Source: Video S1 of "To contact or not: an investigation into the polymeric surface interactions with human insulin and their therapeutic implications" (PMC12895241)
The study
The authors mix FITC-labelled recombinant human insulin at pH 3 with fluorescent polystyrene particles (nominal diameter 1 µm, amine- or acid-terminated, 100 µg/mL), shake the mix at 37 °C for 2 to 72 h, and examine it by confocal and fluorescence lifetime microscopy. There are no cells.

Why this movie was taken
It belongs to the confocal part of the study. The text lists Video S1 as a 3D rendition of a FITC-insulin agglomerate (0.25 mg/mL) with amine-terminated particles after 48 h of incubation. Green is presumably FITC-insulin and orange the particles; no colour key is given. Single panel, 100× oil objective, room temperature, scale bar 10 µm, 34 frames. No clock or depth is printed. It is unsure whether successive frames are time points or focal planes; the text says 3D, but the first and last frames show a similar view of the central green object.

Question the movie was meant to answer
How are the insulin and the particles placed relative to each other, and does this differ between frames?

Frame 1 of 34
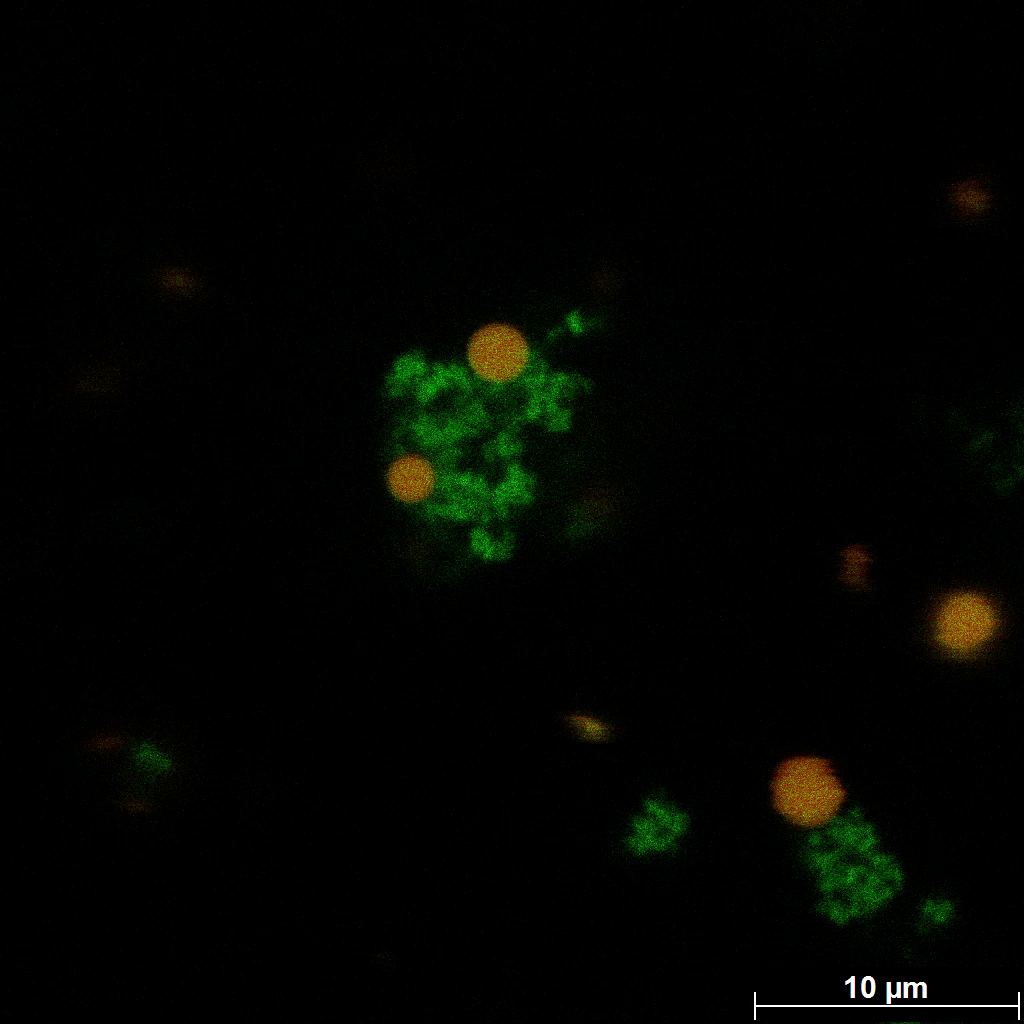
Human insulin is clumping here in the presence of polystyrene particles, listed as amine-terminated, and the movie asks where each sits relative to the other. Insulin normally stores as zinc hexamers. From other work, acid and agitation at 37 °C favour partial unfolding and self-association, and hydrophobic surfaces such as polystyrene are known to induce it (PMC9667547). At pH 3, below insulin's isoelectric point of about 5.4, insulin is positively charged, as the amine groups should be, so attachment would probably depend on hydrophobic contact with polystyrene, or on charge screening.

The presumed FITC-insulin has already formed porous, lumpy agglomerates, the central one roughly 8–9 µm across; 48 h is the listed time, if the listing belongs to this movie, since the paper's other movie is the one that shows a rotating 3D rendition. The lumps are joined around dark gaps, and no individual fibrils are resolved. Two particles sit at the margin of this agglomerate, and another touches the end of a smaller clump. Contact looks patchy: no particle shows a distinct insulin shell, though a thin adsorbed layer would be unresolved. One insulin clump has no particle beside it in this plane, and one bright particle appears insulin-free. The sharply outlined particles measure about 2–3 µm, while smaller mobile ones, at about 1–1.5 µm, come closer to the nominal 1 µm. Ragged or truncated particle outlines suggest some move during scanning. One frame cannot show whether particles seeded the agglomerates or stuck to them later.

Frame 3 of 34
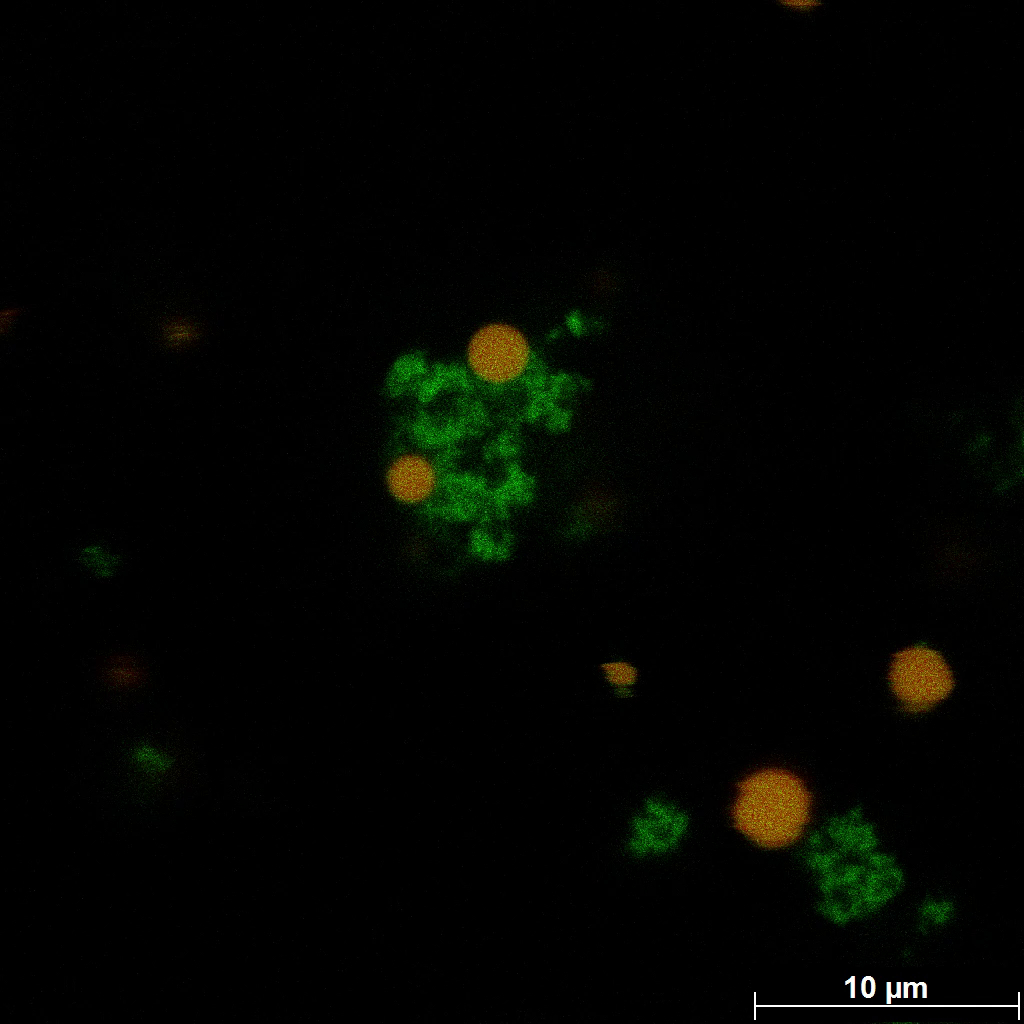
The insulin–particle mix contains a held population and a mobile one. The large agglomerate keeps its lobes, pores and two marginal particles in place, so those particles are probably bound or wedged there, and the agglomerate itself probably rests on the coverslip. The particle at the end of the smaller clump shifts about 1.5 µm to the clump's flank without dragging or deforming it. The earlier "touching" was therefore probably proximity or weak, reversible contact, as like charges might allow. The insulin-free particle moves nearly 3 µm on a different heading, which fits Brownian motion better than uniform flow. A small insulin fragment also appears and seems to drift, so not all insulin is anchored.

Because the fixed clumps keep the same cross-section while free objects move, these frames look like repeated scans of one plane rather than depth steps. A free sphere keeps nearly the same position in both channels despite its large step, so motion between channel scans is an unlikely source of the thin insulin-channel fringes on moving particles. Adsorbed protein or a slight fixed channel offset remains possible. No growth is evident.

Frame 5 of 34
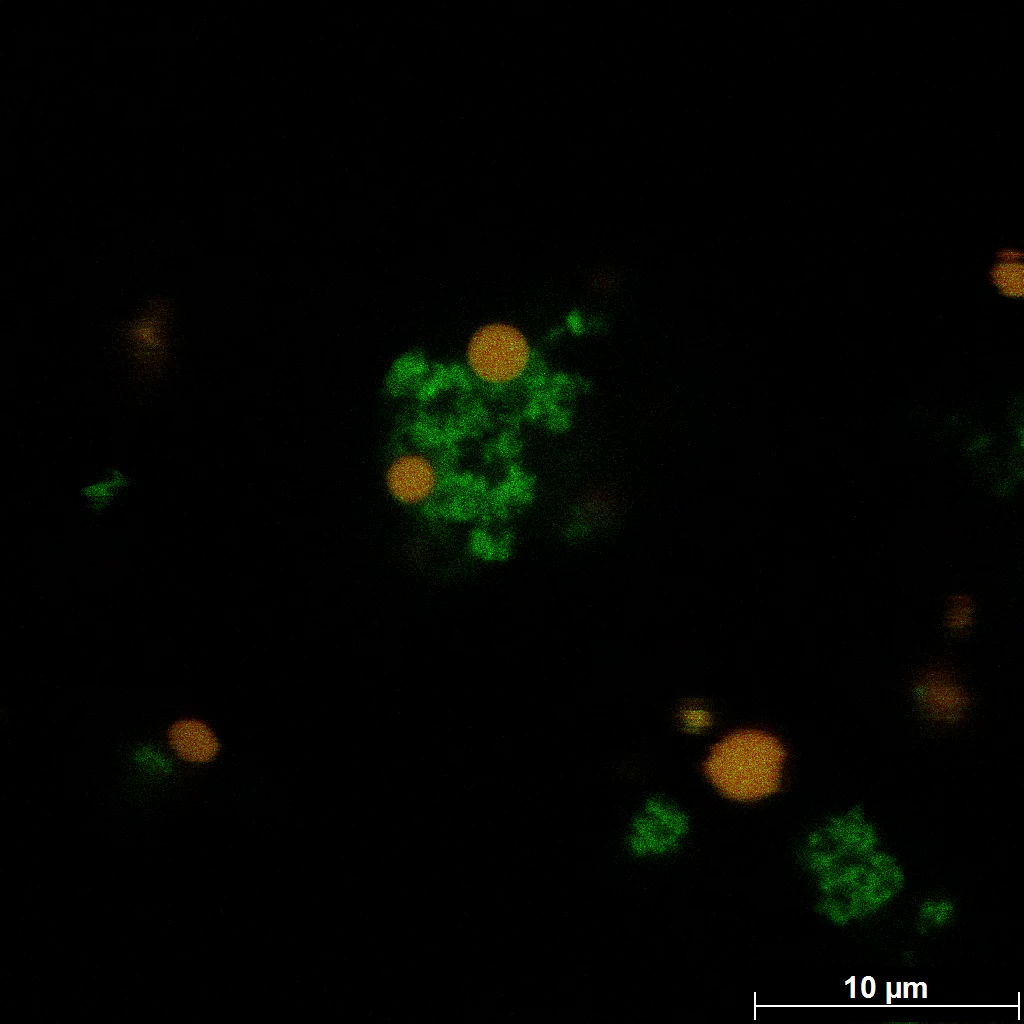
The particle beside the smaller insulin clump leaves it, which supports the earlier reading of proximity or weak contact: it first slides slightly along the flank, then ends about 2 µm clear, and the clump is neither pulled nor reshaped. Encounter alone does not bind insulin to particle here. Meanwhile a probably single particle rises into focus, moves about 3–4 µm and comes to lie against a small, stationary insulin clump; whether it sticks cannot yet be judged.

By contrast, the large agglomerate still holds its two marginal particles, and a blurred particle–insulin pair beside it also stays put. Attachment is therefore probably selective, perhaps needing exposed hydrophobic patches or trapping during growth.

A small free particle probably carries insulin with it. An insulin-channel spot sits just below it at first, and then its whole body shows a higher share of insulin signal than other particles of its size, which simple bleed-through would not give unless particles differ in emission. It moves freely, so insulin on a particle does not by itself anchor it. An insulin fragment tumbles and drifts without a visible particle. Another free particle dims as it leaves the focal plane, so motion is three-dimensional, still consistent with Brownian motion.

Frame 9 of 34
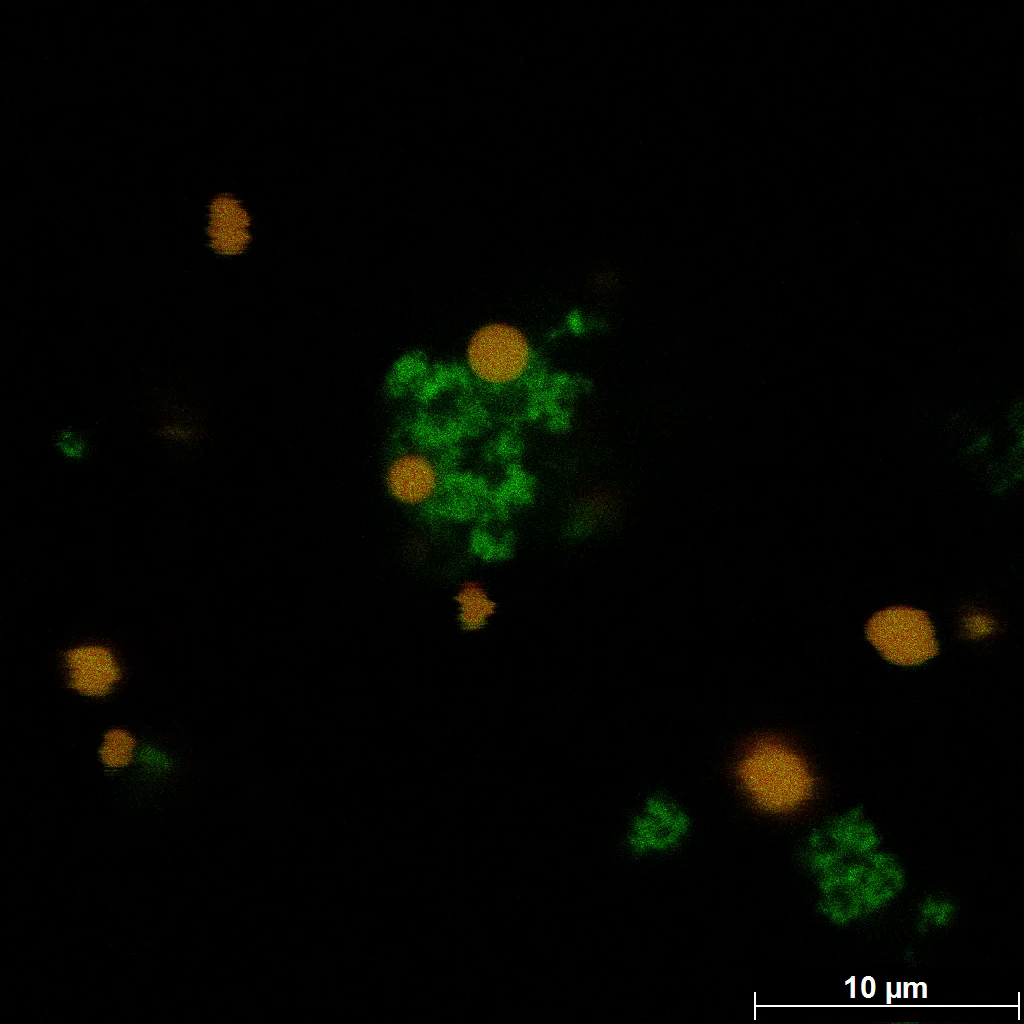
The insulin clumps keep failing to capture particles that reach them. The particle that had come to lie against the small out-of-focus clump dims and then leaves, so that contact did not stick, and the clump stays in place without it. By the current frame a particle sits on the clump's opposite side; it may be the same one returning or another. Such brief visits fit weak, reversible encounters, probably because like charges at pH 3 limit adhesion.

The large agglomerate still holds its two marginal particles, while a small mobile particle approaches its lower lobe but stops about 1 µm short. The large particle near the two other clumps wanders only about 1 µm, probably because bigger spheres diffuse more slowly; it approaches one clump without visibly joining it.

The small dual-signal particle moves and then leaves focus with both signals together. Another large particle enters focus with a compact insulin-channel patch at its lower edge, possibly adsorbed insulin or a fragment passing beside it. No clump visibly grows.

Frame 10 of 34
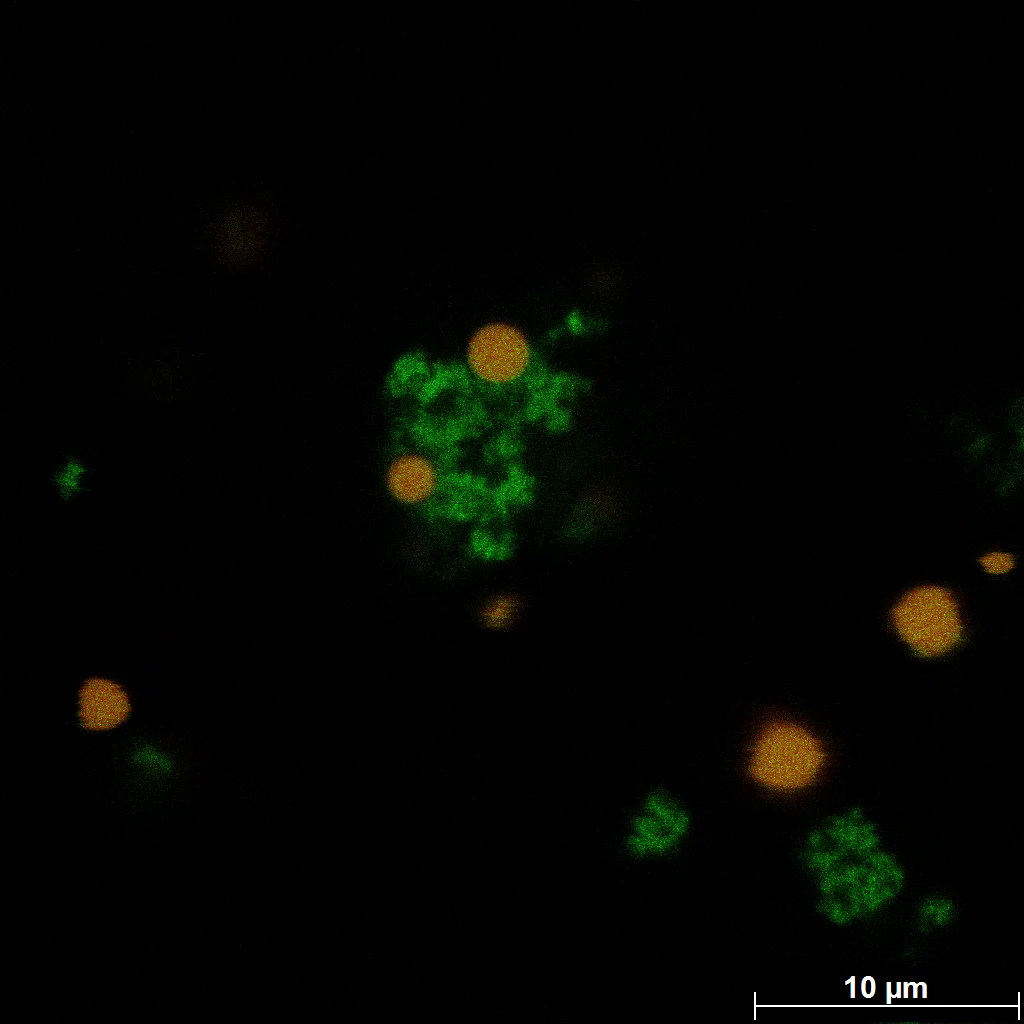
The dim insulin clump again fails to keep its visitor. The small particle beside it is gone from this plane, while the clump stays where it was. The larger neighbour has probably moved about 1.3 µm closer without touching, although the two particles could have been swapped between frames. The particle below the large agglomerate also does not bind: it slips about 1 µm sideways and dims, probably leaving focus, while the agglomerate keeps its lobes and both marginal particles.

Diffusion still explains the free objects. The large particle near the two clumps drifts about 1 µm away from them, and the other large sphere moves a similar distance on a different heading. Its small companion travels about 2.5 µm, so the two are not bound as a pair. The insulin-channel fringe stays near that sphere's lower edge, which keeps adsorbed insulin possible but does not rule out channel offset. The free insulin fragment shifts about 1.3 µm and changes outline, probably by tumbling.

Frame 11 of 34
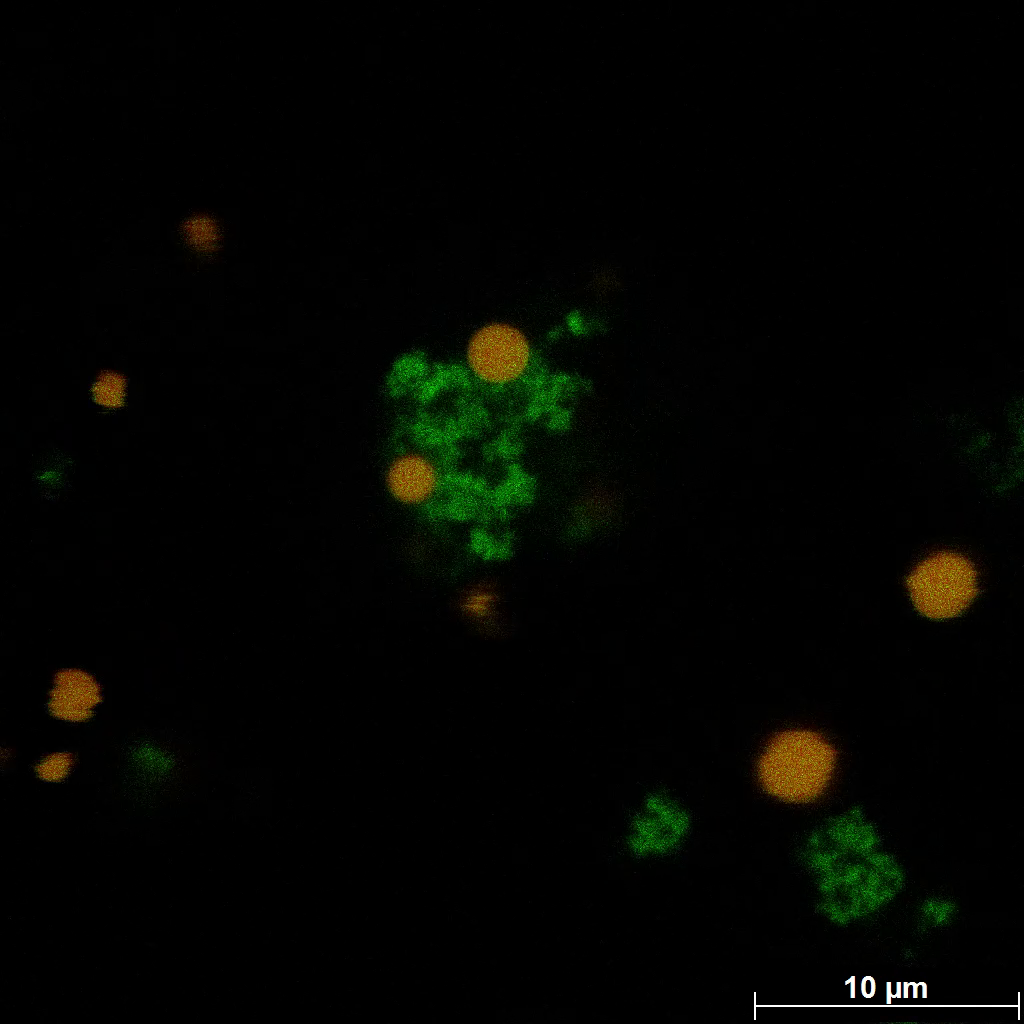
Particles keep diffusing past the insulin clumps without binding. The large particle near the two clumps moves back about 0.5 µm toward the larger one but remains roughly 1 µm away, and neither clump changes shape. The particle beside the dim clump moves about 1 µm farther off. A small sphere comes into focus on that side, also without contact.

Below the large agglomerate, the dim particle shifts about 0.9 µm but is still in view; my suggestion that it was leaving focus was premature. It hovers near the lower lobe, so a weak tether is possible, but chance lingering explains it equally well.

Elsewhere, two small particles sharpen or appear, while the large sphere's companion disappears and the insulin fragment dims. The agglomerate and its two marginal particles look unchanged, so axial diffusion explains this exchange better than refocusing. The large sphere moves about 1.5 µm and its insulin-channel fringe is fainter, which weakens the case for a stable adsorbed patch, although rotation could also hide one.

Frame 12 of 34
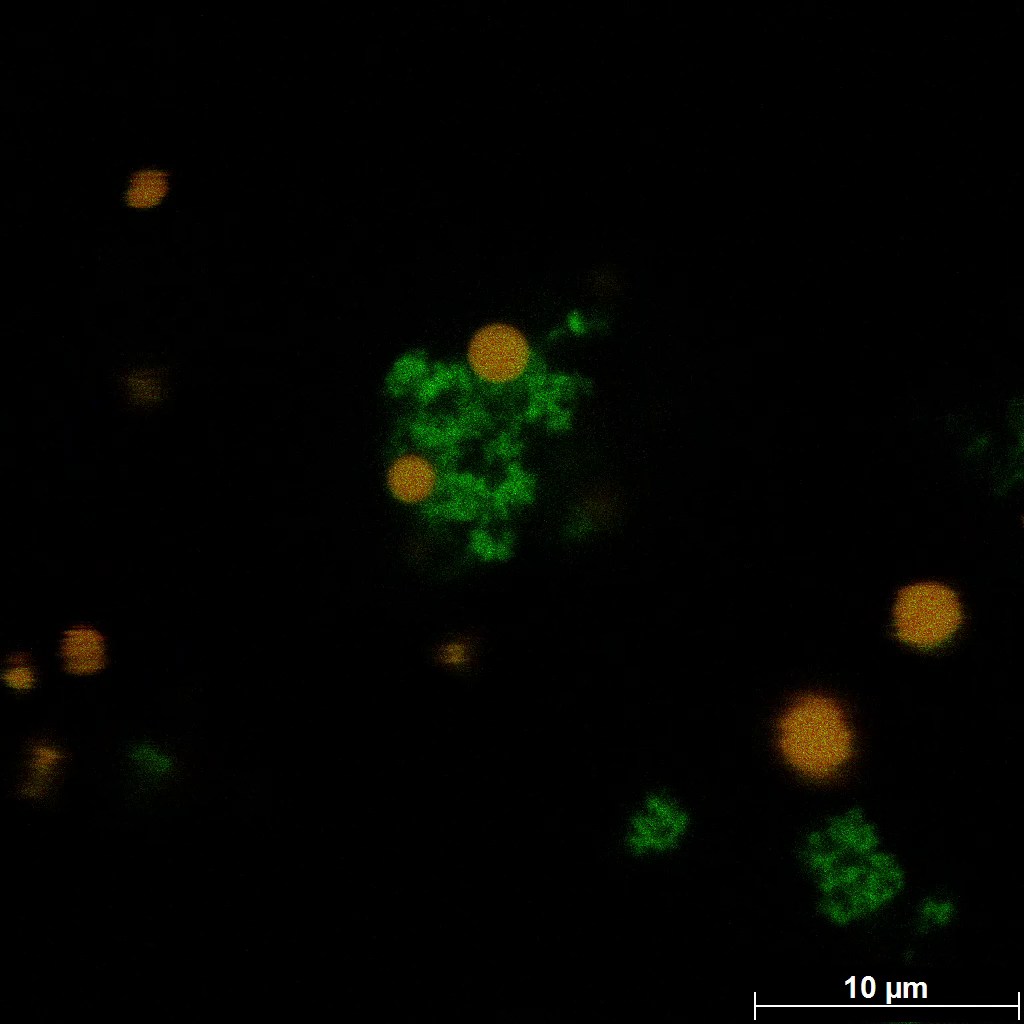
Diffusion separates particles from insulin again, and nothing new is captured. The particle below the large agglomerate travels about 2 µm farther from its lower lobe, to nearly 4 µm away, which makes the weak tether I suggested unlikely: its lingering was probably chance. The large sphere near the two clumps also retreats, widening its gap from about 1 to 1.5 µm, and leaves both clumps unchanged.

The other large sphere moves about 1.2 µm in roughly the opposite direction, so the two spheres draw closer, which argues against a shared current. Its insulin-channel fringe strengthens again at the lower edge. Both spheres show the same tiny downward shift of the insulin channel, well under 0.1 µm, although they move in opposite directions, so a fixed channel offset explains part of a repeatedly low fringe better than movement between scans. The fringe is stronger on this sphere than on its neighbour, however, which leaves room for some adsorbed insulin.

The free insulin fragment is no longer visible, probably out of focus. The large agglomerate keeps its lobes and both marginal particles, so the bound and free populations still do not visibly exchange.

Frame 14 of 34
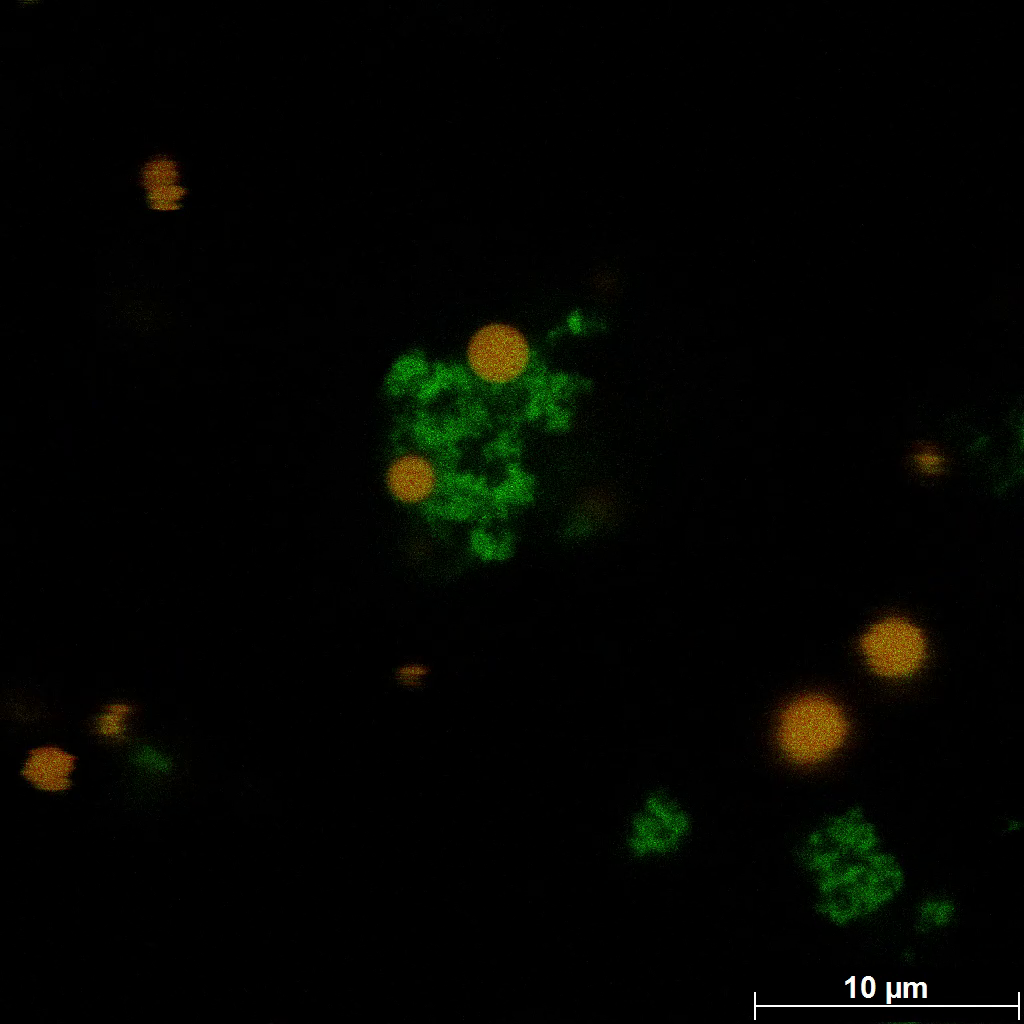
Free particles still meet insulin without joining it. A small particle reaches the margin of the dim insulin clump, then lies slightly farther away one frame later, and the clump does not move. Either it made a weak contact that failed to hold or it passed at a different depth. The particle below the large agglomerate keeps receding, to about 5 µm from its lower lobe, further weakening the tether idea.

The two large spheres draw closer as one drifts about 1.7 µm while the other barely moves, yet a gap of nearly 2 µm remains. That distance is probably too great for direct attraction, so diffusion suffices. The drifting sphere's insulin-channel fringe nearly fades as its outline softens, so a patch turned out of section or a change in depth could explain the loss, and adsorption is neither supported nor excluded. A two-part particle outline could be a doublet, but more likely one particle shifting mid-scan.

The large agglomerate keeps its two marginal particles and its pores, while a small insulin fragment enters view without a visible particle.

